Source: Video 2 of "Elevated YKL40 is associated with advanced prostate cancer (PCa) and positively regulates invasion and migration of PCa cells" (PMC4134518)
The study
The authors raise or lower YKL40 in human prostate cancer cell lines and test migration, invasion through Matrigel and growth in soft agar.

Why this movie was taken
Movies 1 and 2 are the monolayer wound-healing pair for LNCaP cells carrying either a red fluorescent protein (RFP) control or YKL40 overexpression (YKL.OE), both made by lentiviral vector. By file order this is probably YKL.OE, but no label in the frames confirms it. Cells were grown to confluence on poly-ornithine, treated with mitomycin C for 2 h to limit proliferation, scratched with a 96-pin wound maker, and kept in medium with 5% charcoal-stripped serum. Single greyscale panel, Incucyte imaging at 10×, no fluorescence channel shown; the wound runs vertically. The paper does not explain the dark textured areas at either side. Images every 2 h; printed clock from day 0 0:00 to day 2 0:00 (48 h). A scale bar is at lower left, its value not legible.

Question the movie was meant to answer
Does the YKL40 level affect how LNCaP cells move into a scratch wound over two days?

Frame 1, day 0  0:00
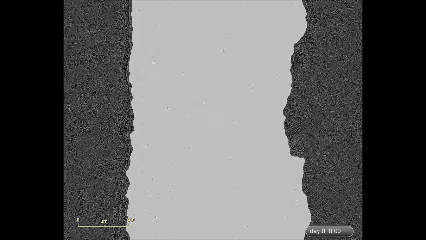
The LNCaP sheet has just been cut, leaving two facing edges of cells with free substrate between them and no visible sign yet of a migratory response. LNCaP are androgen-responsive, E-cadherin-expressing prostate cancer cells that attach weakly to plastic, hence the poly-ornithine, which in other work strengthened their attachment but slowed their movement (PMC4223027). In other epithelial sheets, losing neighbours relieves contact inhibition: edge cells polarise through Rac-driven actin, extend lamellipodia, build new adhesions and may pull followers by their junctions. Mitomycin C crosslinks DNA, so closure should reflect mostly movement and spreading rather than division, while charcoal-stripped serum removes most androgen.

The experiment asks whether YKL40, a secreted chitinase-like protein without chitinase activity, changes that movement. In endothelial and glioma cells it can signal through syndecan-1 and integrins to FAK and ERK (PMC3664773); whether that applies here is not shown. This is probably the overexpressing line, and only the RFP control can supply the comparison.

At time zero the gap is essentially empty, with only scattered specks, probably debris or stray cells. One margin is fairly straight, the other juts into the gap, suggesting the sheet tore unevenly. The dark flanks show no recognisable cells; they are very probably the instrument's mask of the initial wound contour, drawn the same way in another LNCaP study with this system (PMC4223027), so cells should become readable only once they enter the gap.

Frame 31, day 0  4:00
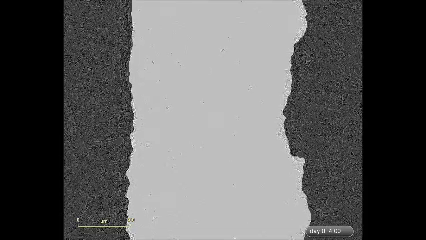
Cells at both wound edges have begun moving into or spreading over the free substrate. A thin, granular rim is present within 2 h and has widened by 4 h along much of the uneven margin, most clearly in its upper recess, below its bulge and beside the step. The straighter margin lags, with only a narrow, broken rim, mostly in its middle and lower parts. The dark boundary has kept its time-zero outline, which supports the mask reading and makes the rim a measure of new ground covered.

The sheet's centre remains open, so this is a first edge response, probably lamellipodial protrusion and new adhesion. Early gain could equally be cells re-spreading after being cut and compressed, before sustained crawling. Its patchiness may reflect local damage or attachment. Individual protrusions are not resolved, and any YKL40 effect needs the control.

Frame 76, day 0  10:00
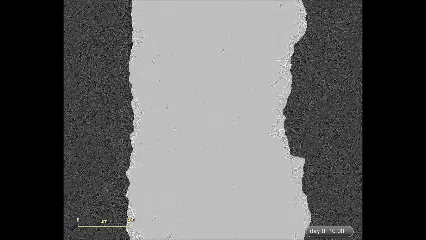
Edge cells have moved from a thin initial rim to active but uneven protrusion, sending narrow processes ahead of the sheet. On the uneven margin, the rim above the bulge breaks into spikes and, by 10 h, a long oblique process, while a tuft of cell material below the bulge tip pushes steadily outward. The straighter margin catches up, with new projections in its upper part and a broader middle rim. This continued growth weakens re-spreading as the sole explanation.

Some processes are short-lived: an oblique one low on the uneven margin at 8 h is gone by 10 h. The edge is therefore probably testing the substrate, with actin-driven extensions persisting only where integrin adhesions hold and withdrawing elsewhere. In other work LNCaP on poly-ornithine carry many filopodia within a day (PMC4223027), whereas androgen depletion lengthens their processes only over days, with short ones by day 5 (PMC6911083). The freed edge and the coating are therefore likelier causes here than steroid loss, and the shape cannot be credited to YKL40. Long processes also exaggerate the advance if the cell bodies stay behind; most of the gap remains open.

A rounded body absent at 6 h lies off the middle of the straighter margin from 8 h, probably a floating cell that has settled.

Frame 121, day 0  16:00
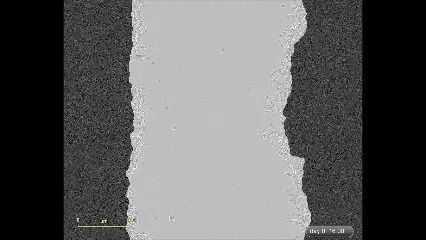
Both wound edges have passed from probing to sustained advance, with cell material now filling in behind the leading processes. On the uneven margin, the long oblique process seen above the bulge is gone by 12 h, but a broader tuft occupies that stretch by 14 h and puts out new processes by 16 h. The clusters around the bulge tip also push further out, leaving bare pockets between them. Below the step, a fairly smooth rim turns spiky from 14 h. The straighter margin forms a broader, more even band, though a short stretch in its upper half stays nearly bare; at the upper border of that stretch one process appears by 12 h and reaches further by 14 h.

This infilling suggests that cell bodies are following, so process length alone no longer explains the advance. The loose clusters and pockets are probably weakly coupled cells moving semi-independently, rather than a tight sheet. A second rounded stray, near the lower straight margin, shifts along the gap, by crawling or drift, while the one off the middle of that margin stays in place. The central gap remains wide.

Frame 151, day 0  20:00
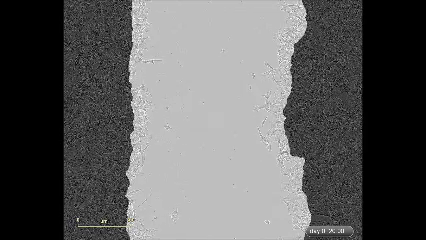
The two margins now advance in different styles. Along most of the straighter margin, and below the step on the uneven one, cells move out as a broadening, fairly continuous band, so followers are probably keeping pace with leaders. Around the bulge, the tufts instead thin into branched, spindly strands with enlarged bare pockets behind them. Their tips gain little ground, and by 20 h one slender strand below the bulge tip looks almost separate from the rim. This qualifies the earlier infilling reading: here cells are probably stretching and loosening junctions rather than advancing as a mass, though thin links could be unresolved. Above the bulge, a small body lies clear of the rim by 20 h where no cell lay at 18 h, probably the first cell to leave this margin.

On the straighter margin, the process at the border of the nearly bare upper stretch lengthens and straightens by 18 h and holds to 20 h, having lasted since 12 h, which suggests firmer adhesion than the transient ones elsewhere. The two mid-gap strays also begin to attach: the lower one flattens and roughly doubles its area by 18 h without moving toward the rim, and the one off the middle shifts slightly toward the straighter margin and becomes irregular by 20 h. Another round body, off the lower uneven margin, moves into the gap between 18 and 20 h, by crawling or drift.

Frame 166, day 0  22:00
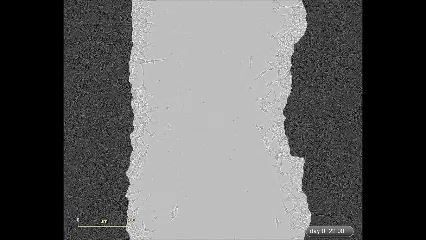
The uneven margin is reconnecting behind its scouts while loosening elsewhere. Below the bulge tip, the slender strand that looked almost separate at 20 h is now backed by a mesh of fine links to the rim, so followers have probably moved in behind it; true detachment looks less likely. Its tip gains little ground. Above the bulge, the tuft is remodelled and a straight oblique process now points in a new direction, consistent with continued probing. The free body ahead of this stretch has moved along the wound and stretched into a spindle parallel to it, so it is probably an attached, crawling cell that has left the sheet.

Below the step, the formerly continuous band opens into strands around bare pockets, so the two styles of advance are not fixed to place. Cells there may be elongating and weakening contacts faster than followers fill in.

On the straighter margin, the long upper process persists and lengthens slightly, supporting firm adhesion. The lower mid-gap stray is now spindle-shaped, favouring an attached, spreading cell, while the one off the middle stays flat and irregular. The body off the lower uneven margin appears elongated and nearer the rim, so its outward move was not sustained.

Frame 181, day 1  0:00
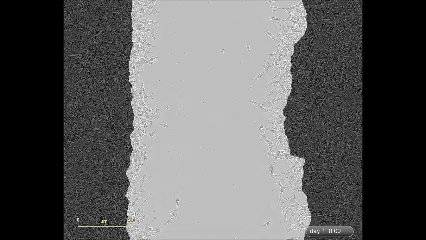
Cells are filling in behind the scouts on the straighter margin, while the front itself gains ground unevenly. The long upper process has shortened into a stubbier, thicker projection, and the nearly bare stretch beside it now holds cell material. The process has probably retracted, or its cell body has moved into it. Either way, its earlier persistence did not mean lasting firm adhesion. A net gain in cover while a tip withdraws again shows why reach alone is a poor measure of migration.

On the uneven margin, oblique strands above the bulge lengthen and a new process appears near the bulge tip. The mesh below the tip becomes denser as its foremost point pulls back slightly, consistent with contraction or infilling. Below the step, strands reach further out around a bare pocket. The free spindle above the bulge continues along the wound in the same direction, at about 13 px in two hours or 8% of the starting gap width, so a cell without neighbours can hold a heading for several hours.

The lower mid-gap stray is now much longer and bent, either one stretched cell or two in contact, and the one off the middle becomes a short spindle nearer the straighter margin. The body off the lower uneven margin lies further out again, so it seems to wander rather than migrate persistently.

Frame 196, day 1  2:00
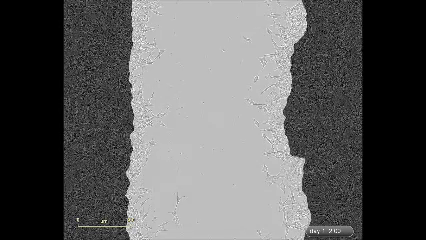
More cells at the uneven margin are leaving the rim as individuals. Above the bulge, the long oblique strands of day 1 0:00 are replaced by shorter, curved or branched ones, and a compact body now lies ahead of them. Another sits off the rim below the bulge tip, while the first free spindle has moved still further along the wound, ahead of the upper recess. Cell bodies have probably moved out along their processes as the rear links thinned, which fits weak junctional coupling, though fine tethers could be unresolved. The process at the bulge tip thickens and reaches slightly further, and below the step, strands push outward around their bare pocket.

On the straighter margin, the stubby upper projection has extended again into a longer, looped strand, so its shortening was one phase of a protrusion-retraction cycle. A new oblique process also leaves the middle rim, close to the short spindle already lying there.

The lower mid-gap body straightens and sprouts a branch at its upper end, supporting live, adherent cell material probing for direction. The front gains only patchily, and most of the gap stays open.

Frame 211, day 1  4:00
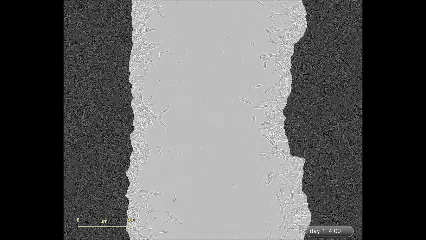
The cells around the bulge are consolidating while a few scouts reach further. The process at the bulge tip extends clearly into the gap, and the rim behind it fills in, so followers are probably taking up the bare ground at its base. The compact body above the bulge stays off the rim but turns and shifts along the wound rather than across it, so leaving the rim has not yet given it a steady direction. The free cell ahead of the upper recess rounds up and turns slightly back. The body below the tip barely moves. Below the step, the strands rearrange into an arch with no clear net gain.

On the straighter margin, the looped upper strand shortens again, its outer part now a separate piece. The middle rim puts out a large forked structure whose lower arm lies where the short stray spindle had been, so it is probably a new process meeting that stray rather than one cell testing two directions. Just below, a small body clears the rim.

The lower mid-gap body now appears as two separate pieces, the lower one branched. This favours two touching cells that parted over one stretched cell, though a thin link may be unresolved; division is less likely after mitomycin C.

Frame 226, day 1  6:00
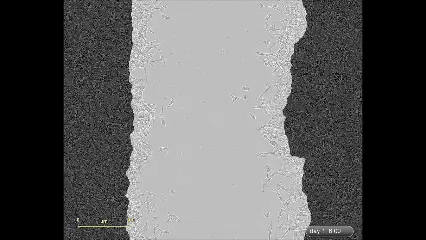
Scouts at the bulge are now separating from the sheet. The process that reached out from the bulge tip is cut back to a short stub on the rim, and two or three small branched bodies lie beyond it in open substrate. The simplest reading is that a leading cell pulled its rear free, while the compact body above the bulge moved across the wound to join it; at two-hour intervals their identities are inferred. The body below the tip only elongates, so leaving the rim does not ensure speed. The free cell ahead of the upper recess is no longer apparent, and a strand from the rim reaches near its place.

On the straighter margin, the forked structure comes apart: its lower arm shrinks to a compact body and its upper one lies as a straight piece clear of the rim, as expected if two touching cells parted. The small body below them elongates toward the open gap. Lower down, a long process disappears. The two pieces of the lower mid-gap body move further apart as the upper one compacts, strengthening the two-cell reading.

Below the step, the arch reopens into strands, and the wandering body off the lower margin moves along the wound toward them. Dispersal is outpacing cohesive advance, with most of the gap still bare.

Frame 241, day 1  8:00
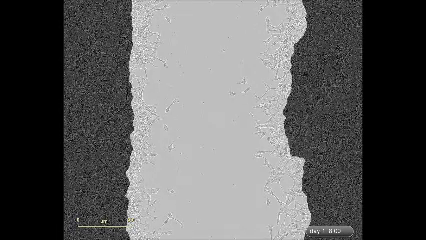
The detached scouts are now moving along the wound more than across it, while the sheet behind them builds new ground. The group beyond the bulge shifts together parallel to the wound, its members becoming more compact and less branched, which suggests that they are withdrawing arms and relocating without a fixed cue toward the far edge. The body below the bulge tip barely moves.

Behind them, the straight process above the bulge gives way to a branched strand. The rim below the bulge tip spreads into several short processes, and the projection beside the step thickens and reaches slightly further, so cells there are probably following their protrusions.

Off the straighter margin, the two cells of the former fork are now clearly apart. A small body lower down, which cleared the rim at 4:00, moves further across the wound, so on this side a lone cell is heading for the open gap. Of the pair near the lower straighter margin, the lower piece extends its arms while the upper stays put. Most of the gap remains bare.

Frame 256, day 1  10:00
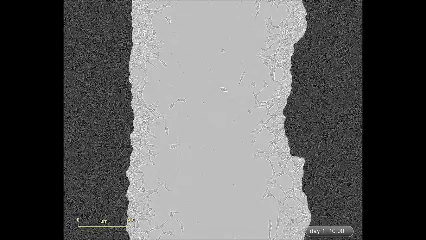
The scouts beyond the bulge are dispersing rather than travelling as a group. One now lies further across the wound as a compact, bright body, another is stretched into a spindle along the wound, and a third is no longer apparent between them, with small bodies now nearer the rim. This weakens my reading of coordinated movement parallel to the wound. The bright body has probably rounded up as it loosened its adhesions; mitotic rounding is less likely after mitomycin C but cannot be excluded.

Behind them, the short processes below the bulge tip give way to oblique strands around an enlarged bare pocket, so the recent infilling there did not hold.

Off the straighter margin, one spindle-shaped cell shifts outward while a branched one lower down becomes compact. The looped upper strand is gone and the rim beside it is more filled. Further down, strands from the rim now reach stray cells, suggesting that the sheet is regaining contact with them. Most of the gap remains bare.

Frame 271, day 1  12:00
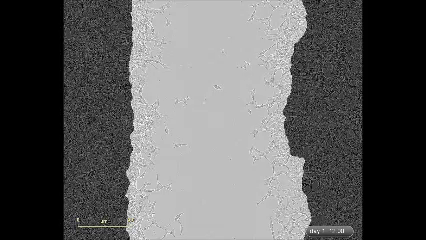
The sheet is rebuilding bridges to cells ahead of it, while scouts continue to diverge. Low on the straighter margin, the strays that rim strands had begun to reach are now joined to the rim by a nearly continuous strand, with a side branch probing along the wound. Probably followers elongated along a path already occupied, though cells overlapping end to end would look the same. Further down, a similar link opens, so such contacts are reversible.

The bright scout beyond the bulge moves a little further across the wound as one compact body. It has not become two, which gives mitotic rounding no support. The spindle near it is gone, and a branched body now lies further along the wound, possibly the same cell changing shape as it turns.

The uneven margin gains in places: near its top, beside the step and below it, strands reach further out, still around bare pockets. Off the straighter margin, one cell becomes branched while another elongates across the wound. The central gap remains open.

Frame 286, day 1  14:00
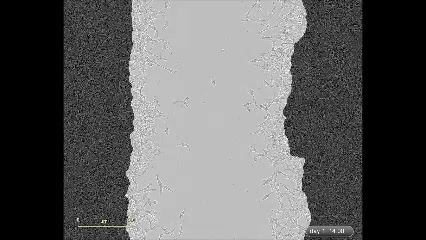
Followers on the uneven margin are catching up with cells that had lain ahead of them. Above the bulge, the isolated branched body is no longer separate, and a broad, pointed wedge of the sheet now reaches close to its position; below the bulge tip, another wedge takes in the ground around the off-rim body. Probably the sheet met these cells or they pulled back into it, so leaving the rim is reversible. The pocket just above the bulge also fills, while the strand at its tip reaches slightly further.

The straighter margin shows the opposite. Its low bridge opens, leaving a multi-armed cell or cluster at its outer end, probably because tension parted a weak contact. Higher up, a long oblique process extends well into the gap. Off the middle of this margin, the small cell that left the rim early on day 1 is still moving across the wound.

The bright scout turns to lie along the wound and moves both along and across it. It loses some of its bright outline without growing, so it may be flattening a little, and there is still no sign of division. Below the step, strands rearrange and cross the bare pocket. The central gap remains wide.

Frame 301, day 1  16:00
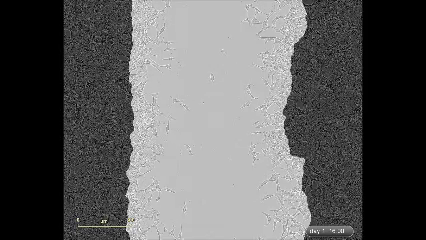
The sheet's links to its leading cells remain easily broken and remade. On the straighter margin, the long oblique process that reached well into the gap at 14:00 has given way to a shorter strand and a separate piece. Several short bodies lie just ahead of the rim above it, so the process probably contracted or its leading cell parted from its follower. Lower down, the multi-armed cell or cluster is again joined to the rim by strands, though its outer tip lies as a separate spindle, showing that lost contact could be partly regained.

The uneven margin partly reverses its last gain. The wedge above the bulge is blunter and shorter, and the branched strand near the bulge tip splits into two bodies separated from the rim, probably because tension exceeded weak adhesion. Below the step, strands rearrange as solid cover thins slightly.

The bright scout becomes slightly smaller and brighter and shifts along the wound, suggesting that it is loosening its adhesions; it remains one body. Off the straighter margin, a branched cell narrows to an oblique spindle, and the small cell below it continues across the wound. The central gap stays wide.

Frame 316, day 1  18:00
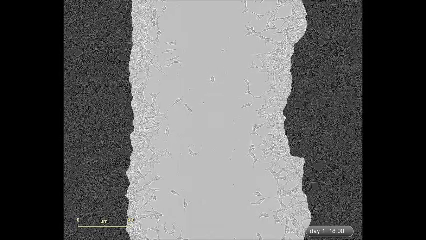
Cells are parting from the sheet at several sites on both margins, so contacts with followers are probably being lost faster than they are rebuilt. Below the step, strands that had reached out from the rim are replaced by branched and short bodies in open substrate, one of them still held to the rim by a faint thread, while the rim behind them is shorter. Probably leading cells are pulling their rears free as followers withdraw. Low on the straighter margin, the gap between the rim strands and the outer spindle widens, leaving the spindle stranded. Below the bulge tip, the outer cluster narrows into a slender chain with a clearer gap behind it.

Near the top of the uneven margin, by contrast, a long oblique strand still joins the rim to a branched outer end, so stretched contacts can persist.

Off the straighter margin, the oblique spindle now shows as two pieces at an angle, either touching cells that parted or one bent cell with a thin, unresolved middle. The bright scout stays single, rounder and nearly in place. Dispersal has not narrowed the wide central gap appreciably.

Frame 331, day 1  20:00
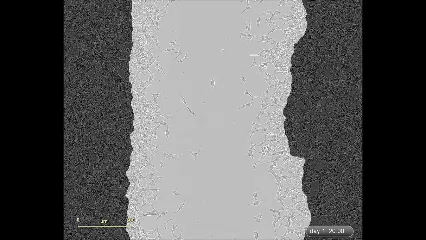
Parting continues at the outer ends, but the rims just behind fill in again, so the sheet gains solid ground after little progress since 14:00 even as more bodies lie free. Near the top of the uneven margin, the stretched strand that had held at 18:00 is now separate short bodies, probably because tension finally exceeded a weak contact. Below the step, the last faint thread to the strays is gone and they spread along the wound. In contrast, a strand above the bulge tip now curves back to the rim, and ground below the tip fills in slightly.

On the straighter margin, rim strands reach toward an off-rim body in the middle, and a long straight process forms lower down, while an earlier oblique one is lost. Higher up, separate short bodies gather into a branched chain, so scouts also regain contact with each other.

The two angled pieces are now one longer spindle, which favours a single bent cell. The bright scout stays single, drifting slightly along the wound. The central gap remains wide.

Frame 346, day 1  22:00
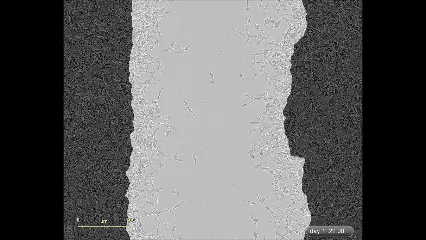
The balance has swung back from parting to reconnection, with followers and scouts elongating until they touch again. Low on the straighter margin, the straight process now runs into the oblique spindle that lay ahead of it, forming one long strand well into the gap. Further up, rim strands reach the off-rim body in the middle. Near the top of the uneven margin, the short bodies that had parted are again a branched strand linked toward the rim, reaching further out, and below the step an oblique strand extends to the strays. Such quick rejoining suggests that stretched contacts had broken without the cells moving far apart; end-to-end overlap would look the same.

The bright scout elongates along the wound and covers more substrate but stays single, so it has probably re-spread. A compact cell off the straighter margin becomes a spindle parallel to the wound. These links add reach more than solid cover, and the central gap remains wide.

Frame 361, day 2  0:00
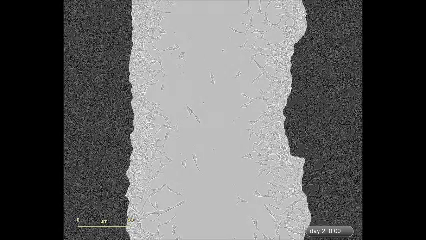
At 48 h the cells are still trading contacts, with links made at 22:00 surviving only in places. Low on the straighter margin, the long strand persists and a second, arched strand reaches out above it. In the middle, followers fill in around the off-rim body, so reconnection there became cover. Just above, however, a process is replaced by a short isolated body beside a retreating rim, and the upper chain parts into separate bodies. On the uneven margin, the branched strand near the top breaks again, and a body below the step lies further out. Contraction against weak adhesion probably explains these breaks.

The oblique spindle stays single and shifts slightly, supporting the one-cell reading; the bright scout barely moves. The small cell that left the middle straighter margin early on day 1 has advanced across the wound through most intervals and now lies about a fifth of the starting gap width beyond where it came free.

Over two days the straighter rim advanced by about 21% of the starting gap width and the uneven one by about 26%, leaving about half the gap bare. Cover kept growing through the cycles of protrusion, detachment and rejoining, apart from a pause late on day 1. This fits weakly coupled cells, some of which hold a heading alone while others wander. Whether YKL40 speeds or loosens this movement cannot be judged without the RFP control.

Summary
Scratching removed neighbours from LNCaP edge cells, which then extended processes, attached and drew followers into open substrate. A thin rim appeared by 2 h. Processes probed unevenly through 10 h, and cell material filled in behind them by 16 h. From 20–22 h, parts of the uneven margin opened into strands around bare pockets, and a first cell left that margin and crawled along the wound; the straighter margin stayed mostly a continuous band. By day 1 6:00, several branched bodies lay free beyond the rim. Until day 2 0:00, cells repeatedly lost and regained contact. Some free cells turned, wandered or stalled, but two off the straighter margin kept moving across the gap.

The open channel between the rims narrowed fastest from about 10 h to day 1 2:00, then more slowly, with solid cover pausing from day 1 14:00 to 18:00. By 48 h the straighter rim had advanced about 21% and the uneven one about 26% of the starting width, leaving about half the gap bare. Progress probably depended on protrusion, adhesion and followers filling in, with weak cell–cell coupling letting leaders separate. Mitomycin C makes movement and spreading the likelier source of new cover, although division was not measured. The dark flanks, very probably the instrument's mask of the initial wound (PMC4223027), hide what the followers were doing there.

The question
Alone, this movie shows how one LNCaP population moves, not whether YKL40 changes that movement. Day 0 0:00, day 0 22:00 and day 2 0:00 show incomplete advance from both margins; day 1 6:00 and day 1 16:00 show separated cells, connecting strands and bare pockets. The paired Movie 1, probably the RFP control, starts with a gap of similar width, but its open channel narrows by only about 21% in 48 h, against about 47% here. Its cells also send out thin processes and shed a few bodies, so those behaviours are not special to this movie. If this is YKL.OE, the pair is consistent with faster movement when YKL40 is raised. It does not establish that: the identities are inferred from file order, no YKL40 level is shown, and there is one well of each, so cell density or wound quality could also differ. Labelled replicate wounds are needed.

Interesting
First, scouts often part from the rim and rejoin it (day 1 6:00 to day 2 0:00). Free bodies reach a peak at day 1 20:00, and some are reconnected by 22:00. Weak junctions under tension could explain this. I am confident that gaps open and close, less so that junctions break. Membrane and E-cadherin reporters imaged every few minutes, with and without myosin inhibition, would test it.

Second, free cells differ in persistence. One cell that left the middle of the straighter margin at day 1 4:00 moved about a fifth of the gap across the wound by 48 h along a fairly direct path, and a neighbour also moved across. The first cell to leave the uneven margin instead moved along the wound, and the bright scout crossed for several hours and then stalled. A missing common cue, or different polarity and adhesion in each cell, could explain this. Confidence is moderate because identities are inferred across 2 h intervals. Nuclear tracking could compare persistence in attached and separated cells, with and without added YKL40.

Third, the uneven margin forms more open strands and pockets, especially below the step at day 0 22:00 and day 1 6:00. Edge shape, local damage or coating could loosen the sheet. The pattern is clear here, but its cause is uncertain. Wounds of controlled shape on uniform substrate, with a viability stain, would separate these explanations.

